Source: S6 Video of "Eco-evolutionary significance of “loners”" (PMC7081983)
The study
The authors starve natural isolates of the social amoeba Dictyostelium discoideum on agar, let them go through multicellular development, and ask about cells that do not join the aggregates ("loners"), combining cell counts, time lapses and modelling.

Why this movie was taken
It is a close-up of one small region of a wider time lapse (S2 Video) of strain NC85.2, a wild isolate from Little Butt's Gap, North Carolina, developing on non-nutrient 3% agar. Cells were grown on Klebsiella bacteria, washed free of them and plated evenly. A companion close-up (S5 Video) shows another region of the same time lapse. No fluorescent marker is described; colours are those of the camera image (DSLR on an inverted microscope; 4× objective for the time lapses). Single panel, 330 × 330 pixels, 288 frames. The methods give one picture every 5 min for the time lapses; no clock or scale bar is visible in the frames supplied, and the size of the region is not stated.

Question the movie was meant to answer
How do the cells in this region look, move and change in number over the course of starvation and development?

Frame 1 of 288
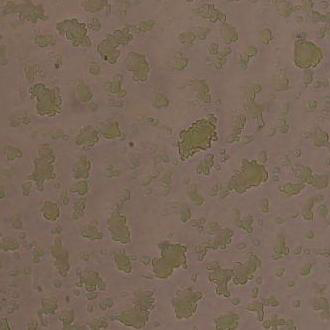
These are starving Dictyostelium amoebae, which live as separate bacterial predators while food lasts. From other work, hunger stops growth and switches on developmental genes. Cells then begin secreting cAMP in pulses, and neighbours sense it through surface receptors, crawl toward it and relay it onward. Relay draws cells into streams and mounds, held together by adhesion proteins, and the mounds become fruiting bodies of dead stalk and dormant spores. Some cells never join. These loners miss out on becoming spores but could resume feeding if bacteria return, so the question is which cells in this patch stay behind, how they behave, and how many remain.

At this point the NC85.2 cells lie scattered across the agar as single, small rounded cells and as irregular clumps, whose scalloped edges are the outlines of individual amoebae. The thicker clumps look denser, probably because cells are piled on one another. The clumps have no shared orientation and no streams link them, so I see no sign of long-range cAMP-guided aggregation yet. They more likely reflect cells sticking together during washing and plating, or early contact adhesion, than signalling centres. One still frame cannot show movement; whether the clumps disperse or grow will help decide.

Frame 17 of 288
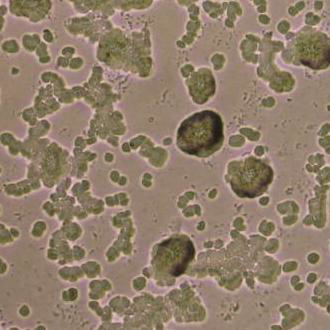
The starving cells first gather locally, and then the clumps diverge: the largest tighten into mounds while many smaller ones loosen. In about 80 minutes at the stated 5-minute interval, ragged clumps draw in neighbours and round up, leaving cleared agar between them. The thickest initial clumps then become compact, dark domes, probably because piled cells block more light. Over the later part of the interval, smaller clumps spread into thin sheets and chains; one rounded clump between the mounds flattens and splits into two small groups. Single cells and pairs now lie close beside mounds without having joined them.

Cell-cell adhesion and cortical tension probably hold the large clumps together, while crawling pulls weakly bound cells apart. A shrinking liquid film could also have helped the early gathering. In laboratory strains cAMP relay usually takes hours to develop, and I see no long converging streams, so these mounds need not be signalling centres. The isolated cells are not yet loners, because they may still aggregate.

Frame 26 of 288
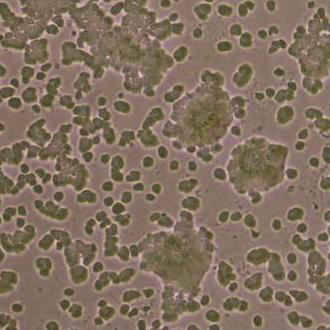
The large clumps are now coming apart, so the dark domes were temporary heaps of adherent cells rather than the start of lasting developmental mounds, and my earlier split between tightening and loosening clumps was mostly a difference in timing. Thin sheets loosen first: one briefly rounds up, spreads, then breaks into small groups and single cells. The domes hold longer, and one merges with the smaller clump beside it. The lower dome then flattens, and the other two follow within about 10 minutes, becoming broad, paler mats with individual cells bulging at their edges.

Cells probably gain traction on the agar and crawl outward, overcoming weak early cell-cell adhesion; absorption of the remaining liquid film might help. Many more single cells and pairs now occupy the once-clear agar. Dispersal readily explains this, though some division cannot be excluded. With no streams yet, these cells are more likely an evenly spreading pre-aggregation population than loners.

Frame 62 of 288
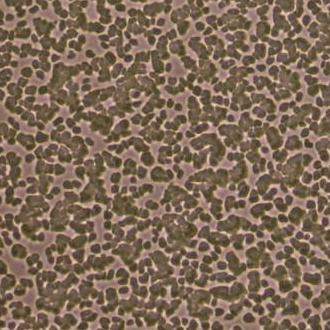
The starving amoebae finish dispersing, and separate heaps become one nearly even carpet of cells. Over about three hours, the heaps shed cells from their edges and shrink. Their flattening in my last note was not final: the remaining cores tighten again into smaller, darker domes. The lower dome breaks up first, the upper pair thins to remnants, and then only small, loose piles are left. Open agar fills fastest early on; in the last hour cells mainly reshuffle among small clusters.

Random crawling out of piled, weakly adherent groups probably drives this. In laboratory strains, the secreted protein AprA also repels neighbours [PMC5821085], which could help. About twice as many cells can now be told apart, but this need not mean division: unpiling exposes hidden cells, and others may enter from outside. Small dark specks on the early agar could be leftover bacteria, so a few late divisions remain possible.

With neighbours now this close, secreted density factors and cAMP could pass readily between cells. Yet I see no shared orientation or streams, so aggregation has not visibly begun and no cell can yet be called a loner.

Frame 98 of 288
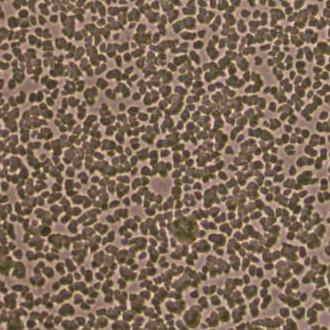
The starving amoebae hold a crowded, motile carpet for another three hours, about eight hours into the movie, without visibly aggregating. Patches of bare agar open in one place and are filled within half an hour while others open elsewhere, so cells keep crawling and trading neighbours with little net transport. The broad, blurred groups of the last note break up further, and more cells now stand out singly or in short chains, although the number that can be told apart rises only slightly. This probably reflects continued unpiling and weak contacts; cell shrinkage during starvation, or a few late divisions, could add to it.

One small group below the centre stays in roughly the same place, fades and darkens by turns, and is now compact and rounded. It is probably a local pile of cells; neighbours do not elongate or point toward it, so it is not evidently a cAMP centre. Cells may be building their signalling machinery unseen, but loners still cannot be distinguished.

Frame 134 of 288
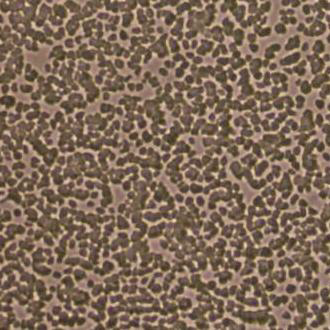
The starving amoebae remain a crowded, unaggregated carpet about 11 hours into the movie, with no lasting order among them. Patches of bare agar still open and refill in new places, so cells keep crawling with no detectable shared drift and no obvious change in number. Neighbourhoods are hardly recognisable from one frame to the next, which means that cells trade partners within about five minutes. The small pile below the centre fades and darkens again, and by the end is only a faint, diffuse patch among its neighbours. This supports a temporary heap of cells over a cAMP centre, which should have drawn cells in and grown.

At this moment some cells toward the lower edge lie in short, nearly parallel rows, but the rows were not there five minutes earlier. Momentary packing in the crowd explains them better than cells polarising and following one another under cAMP relay, and they neither converge nor surround a mound. Loners still cannot be told from cells that have yet to respond.

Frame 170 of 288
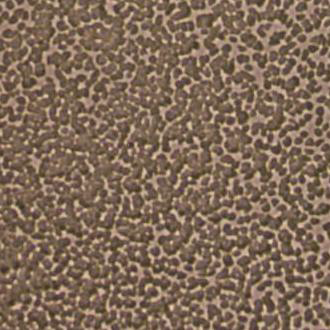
The starving amoebae pack into a tighter, nearly confluent layer, about 14 hours into the movie, and those on the left begin to move together before any stream forms. Early in the interval, patches of bare agar keep opening and refilling. In roughly the last hour the larger ones mostly disappear, leaving narrow channels. The change is uneven: toward the left, cells merge into broad, paler sheets with blurred boundaries, while those toward the right stay darker and more separate.

Over about the last 45 minutes, cells at the lower left keep their neighbours for longer and creep together toward the left edge by about a micrometre or two between frames; earlier no shared movement could be detected. This is the first sign of a centre beyond that edge, although the cells are not yet elongated or visibly aligned. A weak cAMP bias is the likely cause, but no signal is reported here.

Cells probably are flattening and touching more neighbours, perhaps as developmental adhesion proteins accumulate. Net migration into this patch could also raise local density, and a slight loss of focus could exaggerate the blurring, so I cannot infer division. The sparser cells on the right are not yet loners.

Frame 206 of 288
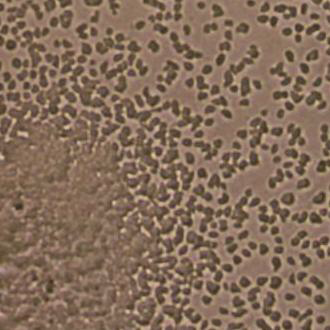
The amoebae finally aggregate, moving toward a centre that lies beyond the left edge. During the first hour the merged sheet spreads and thickens on that side while its cells slide together toward the centre at roughly half a micrometre per minute. Around 15.5 hours cells elongate and align, and over the next hour they form broad streams fanning out from the left, while agar empties on the far side. This fits cAMP relay with cells polarising and adhering as they follow one another. The streams are most strongly aligned at about 16.5 hours.

By about 17 hours they have lost their alignment here. They have become a granular, crowded mass with a smaller outline, fringed by separate, rounder cells where streams had reached. The loss is local: the wider time lapse shows streams on the southern side of the same centre persisting and strengthening meanwhile. It already lasts more than 20 minutes, whereas cAMP waves in laboratory strains repeat every 2 to 8 minutes [PMC6478855], so one gap between waves cannot explain it. Signal or adhesion may have weakened in this sector, perhaps as the centre reorganised.

Scattered cells on the right never visibly joined a stream. They are the first credible loner candidates, though a later wave could still recruit them. Emigration readily explains their thinning, without cell death.

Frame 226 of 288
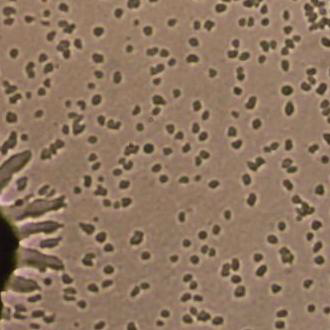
The amoebae resume aggregation and complete most of it here, so the loosening in my last note was a pause, not a failed attempt. Within about half an hour the granular mass smooths and its cells align into radial streams. By about 18 hours a dark mound enters at the left edge, confirming the centre I had inferred. The streams then narrow, lose their branches and shorten to stubs as their outer ends draw inward, while the mound thickens and bulges farther into view.

Renewed cAMP relay probably guides the cells, and adhesion keeps them in file. Many scattered cells disappear from the agar nearest the mound, most likely recruited or moved out of view.

The remaining cells stay rounded, single or in small groups, some right beside streams and the mound. They are now stronger loner candidates. Distance from the centre alone cannot explain them; they may be slower to develop, less responsive to cAMP or poorly adhesive. Late recruitment remains possible.

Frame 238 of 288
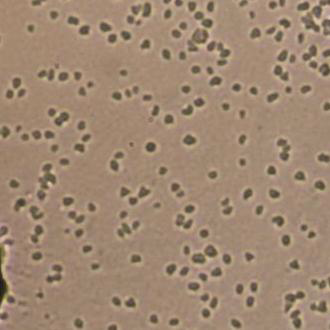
The aggregate takes in the last of its streams on this side and the loner population becomes clear, about 19 to 20 hours into the movie. The stubs shorten and fragment within roughly 20 minutes and are gone by about 30. Most of their cells probably entered the mound, though rounded cells around the breaking ends suggest some were left behind. The mound's edge then recedes until only a sliver remains in view, while a small speck on the agar stays fixed. The wider time lapse shows why: the hollow, ring-shaped mound closes and contracts, while one stream still feeds it on its opposite side. Adhesion probably tightens it.

The cells outside are still alive and crawling: small groups form and dissolve, and cells beside the mound come and go without polarising toward it or forming new streams. One dark, round cell holds its place throughout, perhaps quiescent or dead. Away from the mound the count falls only modestly, by about a tenth. Late recruitment now looks less likely, and these cells are probably loners that no longer receive, or no longer answer, an effective cAMP signal.

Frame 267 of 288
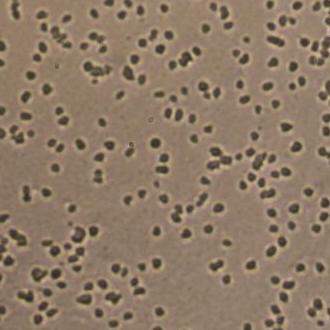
The cells left behind now behave as a settled loner population while their former neighbours become a multicellular body. The mound's last sliver leaves view within the first 25 minutes. The wider time lapse shows that it keeps contracting, then at about 21 hours puts out a finger that lengthens into a slug, heading away from this patch. Over the remaining two hours no stream or shared orientation appears here, and the amoebae gather into short chains and loose groups that break up again while specks on the agar stay fixed. This fits undirected crawling with brief, weak contacts.

Cells spread back over the ground beside the former mound, and the lower left becomes one of the more crowded areas. They may have wandered in from outside or been shed from the aggregate. Their number holds at roughly 220 in this patch, which argues against ongoing recruitment or widespread death and strengthens their identity as loners. Crowded patches alone do not restart aggregation, so these cells probably lack an effective cAMP relay or do not respond to it. The dark, round cell shifts only slightly and may be quiescent.

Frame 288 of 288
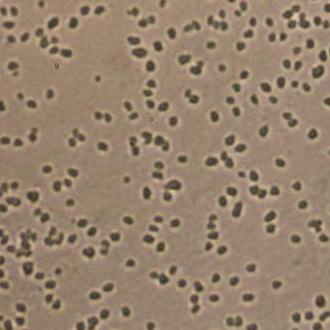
The loners remain scattered, motile and unaggregated to the end, about 24 hours into the movie. On the right, some fifteen to twenty cells draw into a loose group over the first hour, then spread apart again within the last half hour, with no stream or mound forming. The crowded patch at lower left persists, though its members keep rearranging. Such groups look like chance encounters with weak adhesion; a brief local cAMP response is possible, but it does not spread.

Cell number shows no clear trend, so death and division are at most minor or in balance, and exchange across the borders could mask either. The dark, round cell stays near its place at first, but neighbours crowd against it and its later identity is uncertain, so quiescence remains a guess.

Why these cells stayed out is open. Low density alone is not enough: in the companion close-up from the same time lapse, a carpet about three times as crowded also has no mound at 24 hours. Cells may differ in readiness or sensing, or have missed the signal while it lasted. In laboratory strains, loners are alive and motile, are influenced by nutritional state, and resume growth when food returns [PMC4184345], which could make them an insurance against committing every cell to spores and stalk; this movie shows only that they survive and move.

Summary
Starving Dictyostelium amoebae in this patch, about 0.3 mm wide, pass from scattered clumps to collective aggregation, leaving a living minority behind. Over the first 80 minutes the cells gather into ragged heaps and temporary domes. By about 5 hours these have dispersed into a nearly even carpet, probably through crawling and weak adhesion. The carpet stays motile, with cells trading neighbours, until about 13.5 to 14 hours, when it becomes nearly confluent and its left side begins to creep together toward an off-field centre.

From about 15.5 hours cells elongate, align and stream toward that centre. The streams here loosen around 17 hours, then reform, and a mound edges into view by about 18 hours. In other work, pulsed cAMP relay guides such streams and adhesion proteins hold them together; neither is labelled here. The last stream stubs vanish by about 19 to 20 hours, and the mound soon leaves view; the wider time lapse shows it contracting, then becoming a slug. The remaining cells crawl, meet and separate until about 24 hours without aggregating again.

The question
The movie answers this partly. It shows appearance and movement clearly: clumps (frame 1), a crowded carpet of reshuffling cells (frames 62 to 160), shared creeping (from the 160s), aligned streams drawn into a mound (late 180s to 226), then rounded loners, single or in brief groups, crawling without shared direction (238 to 288).

Change in number is clear only in outline. Distinguishable cells about double between frames 26 and 62, at least partly because heaps unpile, then hold near 950. About 220 to 230, roughly a quarter, remain after aggregation, with no clear later trend. Overlap makes the carpet count approximate, and open borders prevent separating division, death and migration. One patch cannot give the strain's loner fraction: in the companion close-up of the same time lapse about three times as many cells remain at the end, still without a mound.

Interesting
1. Loners persist right beside streams and the mound (frame 226), so distance alone cannot explain them; the companion patch shows that low density alone cannot either. They may be less responsive or poorly adhesive, or the signal may have ended before they were ready. I am confident of the pattern, not the cause. A cAMP biosensor, and cAMP pulses applied to left-behind cells, would separate these.

2. Streams lose their alignment at about 17 hours, then reform within about half an hour, while streams on another side of the same centre persist. The pause is therefore local, and it lasts much longer than the 2 to 8 minutes between cAMP waves in laboratory strains [PMC6478855]. A temporary loss of signal or adhesion in this sector, perhaps as the centre reorganises, is a guess. Imaging cAMP and labelled adhesion proteins at shorter intervals would test it.

3. The final loners vary in size: most isolated, compact ones measure about 6 to 10 micrometres across (frame 288). This could reflect nutritional history or cell-cycle phase at starvation, and the largest may be touching cells that look like one. I am unsure. Nuclear and membrane labels, tracking from plating, and refeeding would show whether size predicts fate or recovery.

